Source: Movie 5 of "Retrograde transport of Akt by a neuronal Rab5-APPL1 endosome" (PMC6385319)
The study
The authors film fluorescently tagged endosomal proteins in axons of cultured mouse hippocampal neurons, track the endosomes, and ask which of them could carry signalling molecules.

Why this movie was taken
The text does not cite movie 5. From file order and appearance it is most likely the dual-colour recording of living neurons expressing GFP-Akt1 (green; a kinase with a large cytosolic pool) and mCherry-APPL1 (red; a Rab5 effector and Akt adaptor on endosomes), both delivered by lentivirus. Neurons were grown in a microfluidic chamber, axons extending through microgrooves towards BDNF, and imaged at 15 days in vitro by spinning disc microscopy, both colours simultaneously. No drug treatment is mentioned. Single merged panel; the printed clock runs from 0 to about 2 min over 261 frames (about 0.46 s apart). Scale bar 10 µm. In related figures cell bodies lie to the left; this is not stated for this movie.

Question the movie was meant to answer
Is Akt1 found on APPL1 structures in the axon, and do these structures move, and in which direction?

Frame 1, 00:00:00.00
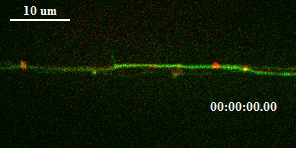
These hippocampal axons, probably expressing GFP-Akt1 and mCherry-APPL1, must move signals between distant tips and the cell body. In general, BDNF activates TrkB, and PI3K lipids recruit Akt to membranes, where it is phosphorylated. APPL1 binds Rab5 on early endosomes and can also bind Akt, so an APPL1 endosome could serve as an Akt signalling platform. If dynein carried it toward the soma, it could deliver that signal over long distances; if it stayed put or jittered, its signalling would remain local. The recording tests whether Akt1 rides on these endosomes and which way they go.

At the start, Akt1 fills the main axon as a continuous thread, as expected of a largely cytosolic kinase, and it is brighter beyond a short side protrusion, perhaps because a thicker or second, more strongly expressing axon joins there. APPL1 is instead concentrated in a few discrete puncta, probably endosomes or small clusters: one lies far along the dimmer stretch, and two sit about 5 µm apart on the bright stretch. One of this pair overlaps strongly with Akt1, while its larger neighbour is mostly APPL1. Overlap alone cannot prove binding, because cytosolic Akt1 surrounds every organelle in so thin a process; shared movement would be stronger evidence. Motility and direction cannot yet be judged.

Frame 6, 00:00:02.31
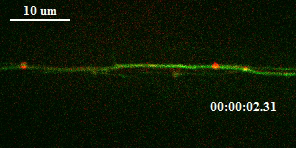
The APPL1 structures are holding their positions: all three bright puncta stay in place to within about 0.1-0.2 µm over 2.3 s. Dynein- or kinesin-driven endosomes in other axons commonly run at around 1 µm/s, so a sustained run would have carried one about 2 µm, which would be obvious here. These puncta are therefore not in processive transport now. They may be tethered, perhaps to actin or local membrane, paused on microtubules, or held by opposing motors; the interval is too short to tell a pause from lasting immobility.

The smaller punctum of the pair keeps its strong Akt1 overlap throughout, so this is not a chance crossing of two moving carriers. A fixed local swelling filled with cytosolic Akt1 could look the same, however. Just beyond it, two Akt1-containing processes diverge, which favours bundled axons or a branch point and means that neighbouring puncta may not share one axon.

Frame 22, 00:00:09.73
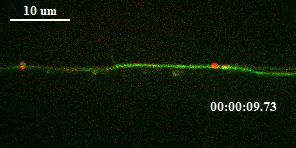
The smaller APPL1 endosome has left its pause and is now in processive transport, with its Akt1 signal moving along with it. It holds near the fork until about 6 s, creeps roughly 0.3 µm by 7.4 s, then runs about 3 µm toward its larger neighbour at 1.2-1.4 µm/s, leaving no bright spot behind. That speed and straightness fit a microtubule motor. If the cell bodies lie on the side it is heading for, the run is retrograde and probably dynein-driven, but the movie does not show polarity.

This corrects the earlier idea of a fixed Akt1-filled swelling: the shared movement supports Akt1 riding on the APPL1 structure, although signal crossover between channels is not excluded. The carrier now looks stretched along the axon, from movement during exposure or perhaps tubulation.

The larger APPL1 punctum, now about 1.6 µm ahead, and the distant one both stay put, so motility differs between individual endosomes. Whether the carrier passes or stops at its neighbour is still open.

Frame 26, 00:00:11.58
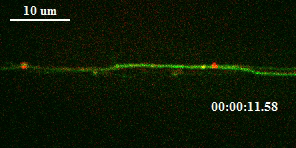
The Akt1-positive APPL1 endosome passes its stationary neighbour without stopping, which answers the open question. It reaches and overlaps the larger punctum at 10.2-10.7 s, emerges on the far side by 11.1 s, and ends about 1.9 µm beyond. It covers about 3.7 µm at a mean of 2 µm/s, fast but within the range of microtubule motors, and slows in the last step. There it becomes compact again, so its earlier stretching was probably motion during exposure rather than tubulation.

The larger APPL1 punctum does not move and stays mostly free of Akt1 afterwards, so the encounter shows no lasting fusion or obvious exchange. It sits slightly to one side of the carrier's path, probably leaving the track clear, or it may lie in an adjacent axon. Akt1 travelling with one APPL1 endosome but not enriched on the other suggests that their cargo or membrane state differs.

The distant punctum shifts only about 0.3 µm, in the opposite direction, too little to call a run.

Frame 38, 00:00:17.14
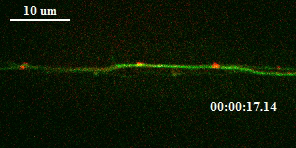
The Akt1-positive APPL1 endosome is now a long-range carrier: it covers another 10.5 µm in 5.6 s without reversing, about 17 µm since leaving the fork. Its mean speed of 1.9 µm/s hides a stuttering run: about 1 µm/s at first, then 2, down to 1.2 near 15 s, then up to nearly 3. Slowing without reversal suggests one motor type dominates, perhaps with brief obstacles or changing motor engagement.

The Akt1 signal stays with APPL1 throughout, strengthening the case that Akt1 rides on the endosome, since a moving organelle should leave purely cytosolic kinase behind. Whether that Akt1 is active cannot be seen.

A second, small APPL1 punctum with little obvious Akt1 appears beyond the fork, on the dimmer process, and moves the same way at roughly 0.4-0.8 µm/s. A shared direction fits retrograde traffic, but polarity remains unproven. The large punctum stays put and the distant one only wobbles, so mobile and stationary APPL1 pools coexist.

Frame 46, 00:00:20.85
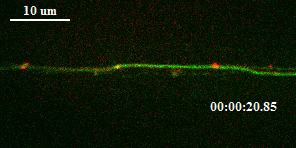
The Akt1-positive APPL1 endosome is slowing into a stop-and-go phase: it advances another 3.7 µm in 3.7 s, about 1 µm/s, half its earlier average. It still moves at 1.2-1.7 µm/s until 18.5 s, creeps only about 0.4 µm in the next second, makes another short run, and then nearly halts where the axon bends and dims beside the side protrusion. It never clearly reverses, so one motor type probably still dominates. Curved or ending microtubules, or crowding at a possible junction, might hinder it, but the first slowdown came before the bend.

Akt1 and APPL1 coincide tightly in a compact spot as the carrier slows, as expected with less motion during exposure, so this need not mean fresh Akt1 recruitment. If it continues into the dim stretch, the two stretches are probably one continuous axon.

The small APPL1 punctum beyond the fork barely moves at first, then resumes at about 0.5 µm/s in the same direction; the large and distant puncta remain stationary.

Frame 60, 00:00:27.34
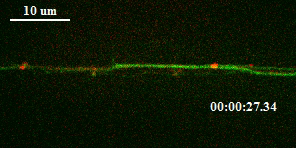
The Akt1-positive APPL1 endosome stays nearly stalled at the bend for about 4 s, then runs on into the dim stretch. It creeps about 0.5-0.7 µm by 25 s, then covers about 3.2 µm by 27.3 s, roughly 1.4 µm/s, without reversing, and reaches the base of the next small protrusion. It can be followed from frame to frame as an elongated APPL1 signal, so the bright and dim stretches are very probably one continuous axon, and the bend delays transport without blocking it.

As it leaves the bend its Akt1 signal drops to about the level of the surrounding axon, while APPL1 falls much less. Smearing during movement or defocus should dim both, so some Akt1 may have been lost, although a weak Akt1 signal would also be hard to detect here.

The small APPL1 punctum beyond the fork also switches from pause to run: it barely moves from 23 to 25 s, then covers about 3 µm in about 1.4 s, roughly 2 µm/s, before slipping back about 0.3 µm near the fork. This revises its earlier picture as a slow carrier; its low mean speed probably reflects pauses between fast motor-driven runs. The large and distant puncta remain stationary.

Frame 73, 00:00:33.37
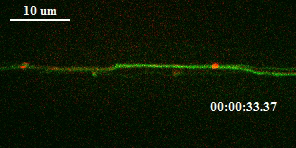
The first Akt1-positive APPL1 endosome continues along the dim stretch in another stop-and-go run. It covers about 3.5 µm by 31 s at roughly 0.9 µm/s, pauses for about 1 s as a compact spot, then runs another 3 µm by 33.4 s at about 2.3 µm/s. Akt1 becomes detectable on it again from about 29 s, weaker than before the bend, so at least part of its Akt1 still travels with it. A fainter APPL1 signal lags behind in the same direction from about 30 s, either a second endosome or a fragment that has split off.

The small, Akt1-poor APPL1 endosome crosses from the fork to the large stationary punctum, advancing about 6 µm in 6 s without a visible reversal, with spurts near 1.9 µm/s, and overlaps the punctum at 33.4 s. It shares the first carrier's direction but has little Akt1, so marked Akt1 enrichment is not needed for APPL1 transport. Its strong APPL1 and near-absent Akt1 also show that APPL1 signal leaks little into the Akt1 channel. Passing, docking and fusion are all still possible.

The thin side protrusion at the bend fades, through retraction or by leaving focus. The large and distant puncta remain stationary.

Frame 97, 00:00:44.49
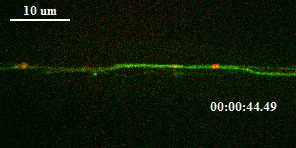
The first Akt1-positive APPL1 endosome reaches the distant stationary punctum, lingers there and passes it. It covers about 4 µm by 36.2 s at roughly 1.5 µm/s, stays beside or over the punctum until about 40 s, then holds about 1.2 µm beyond it from 40.8 to 44 s before starting to move again. It is compact there and still carries detectable Akt1, so Akt1 was not lost for good at the bend. The punctum stays behind, so the encounter shows no lasting fusion; local crowding, a brief tether or motor disengagement could each explain the wait.

The small APPL1 endosome passes the large stationary punctum, so their overlap was neither docking nor lasting fusion. By 35.2 s it is about 3 µm beyond, a mean of roughly 1.7 µm/s, but it then gains only about 0.5 µm over the next 5-6 s. It resumes after about 41 s, covers another 3 µm in the same direction by 43.6 s and halts again. The pause without sustained reversal suggests that motors temporarily disengage or meet an obstacle.

While paused, this endosome lies within the Akt1-filled axon but is not consistently brighter in Akt1 than its surroundings, so the overlap is probably background rather than recruitment.

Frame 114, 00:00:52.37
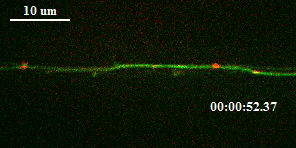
The first Akt1-positive APPL1 endosome completes its journey: it leaves its pause beyond the distant punctum and runs out of view within about 1 s at roughly 2.5 µm/s, with Akt1 still moving with it. It has crossed about 40 µm since leaving the fork, a mean near 1 µm/s including its pauses.

A second Akt1-positive APPL1 endosome then arrives along the brighter branch beyond the fork, so the first was not unique. It is absent at 49.6 s, visible by 50.1 s, and about 6 µm closer to the fork by 52.4 s, roughly 2.7 µm/s, fast but plausible for a microtubule motor. Akt1 and APPL1 move together throughout, supporting Akt1 riding on the organelle. Its elongation at the bend by the fork is probably motion during exposure.

The small APPL1 endosome also alternates pause and run: it gains only about 0.6 µm until 48.2 s, then about 3 µm by 51 s, and halts again. It remains Akt1-poor, so signal crossover from APPL1 is an unlikely source of the Akt1 on the two other carriers. It came from the dimmer branch, however, so lower GFP-Akt1 expression could explain its own lack of Akt1.

All three clear carriers share one direction, consistent with retrograde traffic, though polarity is unproven. The large and distant puncta remain stationary.

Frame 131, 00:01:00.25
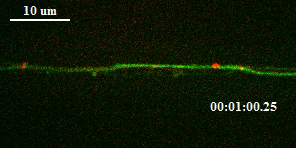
The second Akt1-positive APPL1 endosome pauses at the bend by the fork, then resumes transport toward the large punctum. It gains about 0.9 µm by 55 s, slips back roughly 0.3 µm, and holds there until 58.9 s. It then covers about 1.7 µm in 1.4 s, at least 1.2 µm/s, in its original direction. The first carrier also waited within about 1 µm of this place, so the fork may be a shared obstacle, perhaps crowded or with bent or ending microtubules. Two carriers are few, though, and the small backward slip could be brief motor detachment or opposing motor activity.

Akt1 stays with APPL1 through both pause and run, again favouring association over background. The spot is dimmer once moving, which motion during exposure could explain without loss of Akt1.

The small APPL1 endosome remains paused on the bright stretch, now about 9 s since its last run, and becomes faint. The large and distant puncta remain stationary.

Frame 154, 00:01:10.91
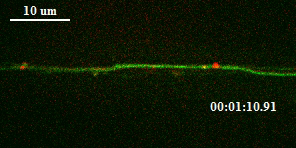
The second Akt1-positive APPL1 endosome runs to the large stationary punctum, lingers there and then passes it. It covers about 3 µm by 62.1 s, roughly 1.7 µm/s, creeps up against the punctum by 64 s, and stays overlapping it until at least 69 s. By 70.9 s a compact Akt1-positive spot lies about 1.9 µm beyond, almost certainly the same carrier, as nothing else nearby could supply it.

The first carrier crossed here without stopping, so the punctum is not a fixed barrier. The wait could reflect local crowding, motor disengagement or transient tethering between the organelles; a brief membrane contact cannot be excluded. While they overlap, Akt1 signal appears along the axonal side of the large punctum, then leaves with the carrier. This argues against lasting fusion or detectable transfer of Akt1, and strengthens the view that Akt1 travels with the mobile endosome.

The small APPL1 endosome remains faint and nearly stationary, about 20 s after its last clear run. The large and distant puncta stay put.

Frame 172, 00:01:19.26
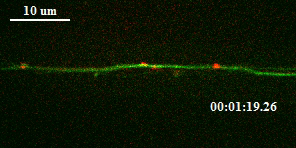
The second Akt1-positive APPL1 endosome switches from creeping to a fast run and overtakes the small, Akt1-poor one. It gains only about 1.7 µm in the first 4 s, with a brief advance around 73 s, then covers about 8.5 µm from 75 to 79.3 s at a steady 2 µm/s or so, without visible reversal. So the slow phase outlasted its stop at the large punctum by several seconds, which makes a tether to that organelle alone a less likely cause; intermittent motor engagement fits better.

The small endosome, probably still the one parked since about 51 s, stays where it was as the carrier passes between 77.9 and 79.3 s. The two lie toward opposite edges of the bright process, so they may use separate microtubule tracks or adjacent axons. One endosome running past a paused one argues against a general block to transport and for control at the level of each organelle.

Akt1 still accompanies the running APPL1, although APPL1 looks slightly offset from the axial Akt1 by the end. The axon around the large punctum meanwhile loses roughly a fifth of its Akt1 signal, while the branch beyond the fork does not, so this is local rather than bleaching: the axon may be thinning or leaving focus there. The large and distant puncta stay put.

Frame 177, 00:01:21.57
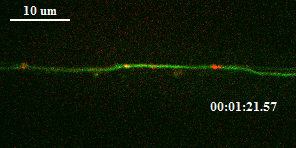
The second Akt1-positive APPL1 endosome keeps its direction but slows, advancing about 2.7 µm in 2.3 s. It moves at roughly 1.8 µm/s in the first step, then at 0.8-1.3 µm/s, with no reversal. This is about where the first carrier slowed before the bend, so a local feature such as crowding or microtubule ends may hinder both. Two carriers cannot prove it, and varying motor engagement would look similar. Akt1 and APPL1 again coincide in a compact spot, so the earlier offset was not lasting separation and Akt1 still appears to ride with the organelle.

The large stationary APPL1 punctum changes shape, flattening and lengthening along the axon toward the fork from about 1.2 to 1.6 µm while staying anchored. Because it is not travelling, motion during exposure is an unlikely cause. It may be tubulating, rearranging as a cluster, or being joined by another small APPL1 endosome.

The small, Akt1-poor endosome and the distant punctum stay put.

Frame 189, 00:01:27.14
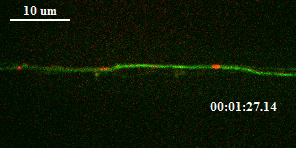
The second Akt1-positive APPL1 endosome stalls at the bend, backs up, then runs through into the dim stretch. It slows from about 1 µm/s to a halt by 84-85 s, reverses roughly 0.8 µm by 86.2 s, then advances about 2.4 µm in 0.9 s, near 2.6 µm/s. This is its largest reversal so far, suggesting opposing motors on one endosome or recoil from an obstacle. Both Akt1-positive carriers have now stalled here, strengthening the case for a local hindrance.

Beyond the bend this carrier, like the first, looks elongated and richer in APPL1 than Akt1. Motion during exposure explains the stretching; less local cytosolic Akt1 may explain the lower overlap, though Akt1 loss is possible. A second carrier crossing here confirms that the two stretches form one transport path.

The distant APPL1 punctum, long stationary, creeps about 0.8 µm the same way after 85 s, leaving a faint Akt1-containing spot behind, so it may have been paused rather than anchored. The large punctum shortens again, arguing against a lasting tubule; the small endosome stays put.

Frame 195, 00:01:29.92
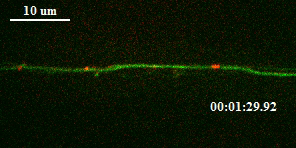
The second Akt1-positive APPL1 endosome carries on past the small protrusion into the dim stretch, in another stop-and-go run of about 2.9 µm in 2.8 s. It covers about 1.3 µm in the first half second, lingers beside the protrusion's base until 28.5 s past the minute, gaining only about 0.5 µm. It then advances roughly another 1.2 µm by 29.5 s and briefly halts. It does not clearly reverse, so its backing up at the bend was probably a brief slip or tug-of-war between motors. It follows the first carrier's path past the protrusion, again as expected for one continuous axon.

As the carrier halts it becomes compact and brighter, with Akt1 again overlapping its centre. That weakens the idea that it lost Akt1 at the bend, since smearing during movement could explain the poorer overlap there.

The distant punctum has stopped creeping and shifts back only 0.1-0.2 µm, so its earlier movement did not become a run. The large punctum and small endosome stay put.

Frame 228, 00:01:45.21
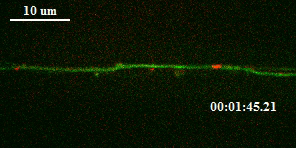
The second Akt1-positive APPL1 endosome runs the rest of the dim stretch, passes the distant punctum and leaves view. It covers about 6.7 µm in the first 5 s at roughly 1.3 µm/s, holds for about 3 s with a slip back of about 0.5 µm, then reaches the punctum by 1:41.5. It overlaps it for about a second, emerges beyond by 1:43 and is gone by about 1:45, having crossed some 49 µm at a mean near 0.9 µm/s. Its Akt1 stands above the axon until about 1:34 and is weak afterwards, so continued Akt1 carriage is likely at first but uncertain later.

A fourth, fainter APPL1 endosome appears on the dimmer branch at about 1:32 and moves the same way, covering nearly 7 µm by 1:45 at about 0.5 µm/s and nearing the fork. Like the small endosome before it on this branch, it is slow and has no detectable Akt1.

The distant punctum only wavers, ending about 0.5 µm farther on. The small endosome stays nearly in place but stands out beyond the Akt1-filled axon's edge, suggesting an adjacent, weakly expressing axon. An Akt1-rich swelling with some APPL1 at its outer edge forms at the bend from about 1:30, where the side protrusion had been, perhaps axonal remodelling or stalled cargo.

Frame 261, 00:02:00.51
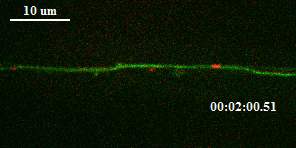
APPL1 traffic has gone quiet here: no clear new carrier crosses the axon in these 15 s, so transport comes as occasional individual endosomes rather than a steady stream. The slow, faint endosome that came along the dimmer branch stops near the fork and becomes too weak to follow, as though it too were held up there. A small signal touches the fork side of the large punctum between about 1:50 and 1:57; it cannot be linked to that endosome and is too brief to call an arrival or fusion.

The large punctum stays anchored, and the small endosome has now been parked for over a minute, probably tethered or without engaged motors. The distant punctum wavers by 0.2-0.4 µm, then ends about 0.6 µm farther in the carriers' direction, still without a processive run. The swelling at the bend persists.

Overall, two APPL1 carriers bore Akt1 and crossed the view, and they moved in the same direction as one clear and one faint Akt1-poor carrier, while other APPL1 structures stayed put. That could support long-range Akt1 signalling, but retrograde polarity and kinase activity remain unproven.

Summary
In these axons, APPL1 sits on discrete puncta, probably endosomes, while Akt1 fills the axon as a mostly cytosolic kinase and is also enriched on some puncta. An Akt1-positive APPL1 endosome waited near the fork until about 7 s, then ran about 17 µm by 17 s, averaging about 1.7 µm/s. It passed a large stationary APPL1 punctum at 10-11 s, stalled at the bend at about 21-25 s, entered the dim stretch, lingered at the distant punctum at about 36-40 s and left view at about 45 s, some 40 µm from its start. A small, Akt1-poor endosome followed in stop-and-go runs and parked from about 51 s. A second Akt1-positive carrier appeared at 50 s, lingered at the large punctum at about 64-69 s, overtook the parked endosome at 78-79 s, stalled and briefly reversed at the bend at 84-86 s, passed the distant punctum at about 1:42 and left view by about 1:45. A fourth, faint endosome with no detectable Akt1 crept toward the fork at about 0.5 µm/s from 1:32. The large punctum stayed put, and the distant one wavered and crept about 1.6 µm overall. Akt1 in the axon around the large punctum fell by about a third after 1:15 while the branch beyond the fork did not change, so the axon probably thinned or left focus there. Such speeds and interrupted runs fit microtubule motors: quantum-dot BDNF in sensory axons averages 1.0 µm/s overall and about 1.5 µm/s between pauses of seconds, with rare reversals (PMC9008462).

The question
The movie answers this partly. Akt1 does appear on some APPL1 structures: two compact spots carried both signals together through pauses and runs (0-25 s and again, more weakly, from 29 s to about 45 s; 50 s to about 1:34), which is stronger evidence than overlap in a thin Akt1-filled axon. Signal crossover is an unlikely cause, because the small endosome was strong in APPL1 with almost no Akt1. The Akt1 signal on both carriers was weaker beyond the bend, through partial loss or poorer detection. Some structures move and others stay: all three clear carriers, and the faint fourth, travelled from the fork side toward the bend, with only brief reversals; any traces the other way were short and at the limit of detection. That direction is retrograde if the cell bodies lie to the left, as in related figures, but polarity is not shown here. Akt1 activity and signalling were not measured.

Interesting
1. Both Akt1-positive carriers paused near the fork and stalled at the bend, yet both got through. Local crowding or microtubule ends may hinder transport there. Confidence is low to moderate, with only two carriers. Mapping pauses of many carriers, then imaging microtubules and actin in the same axon, would test it.

2. The large APPL1 punctum stayed anchored for two minutes while three carriers passed, one after about 5 s of overlap, and the first carrier also lingered about 4 s at the distant punctum. Stationary APPL1 structures could be tethered signalling or sorting stations making transient contacts. Their immobility is clear; contact and function are guesses. In other cells, myosin VI links APPL1 endosomes to cortical actin (PMC5469940), a possible tether. Rab5 co-labelling, photobleaching recovery, actin disruption and super-resolution or correlative electron microscopy would help.

3. Akt1 enrichment differed among APPL1 structures, and the two enriched carriers made the longest runs, about 40 and 49 µm, while the two Akt1-poor ones came from the dimmer branch. Akt1 might mark a particular cargo or maturation state, but the sample is tiny and expression may differ between axons. Labelled BDNF or TrkB, endogenous tagging of Akt1, and PI3K inhibition could test this.

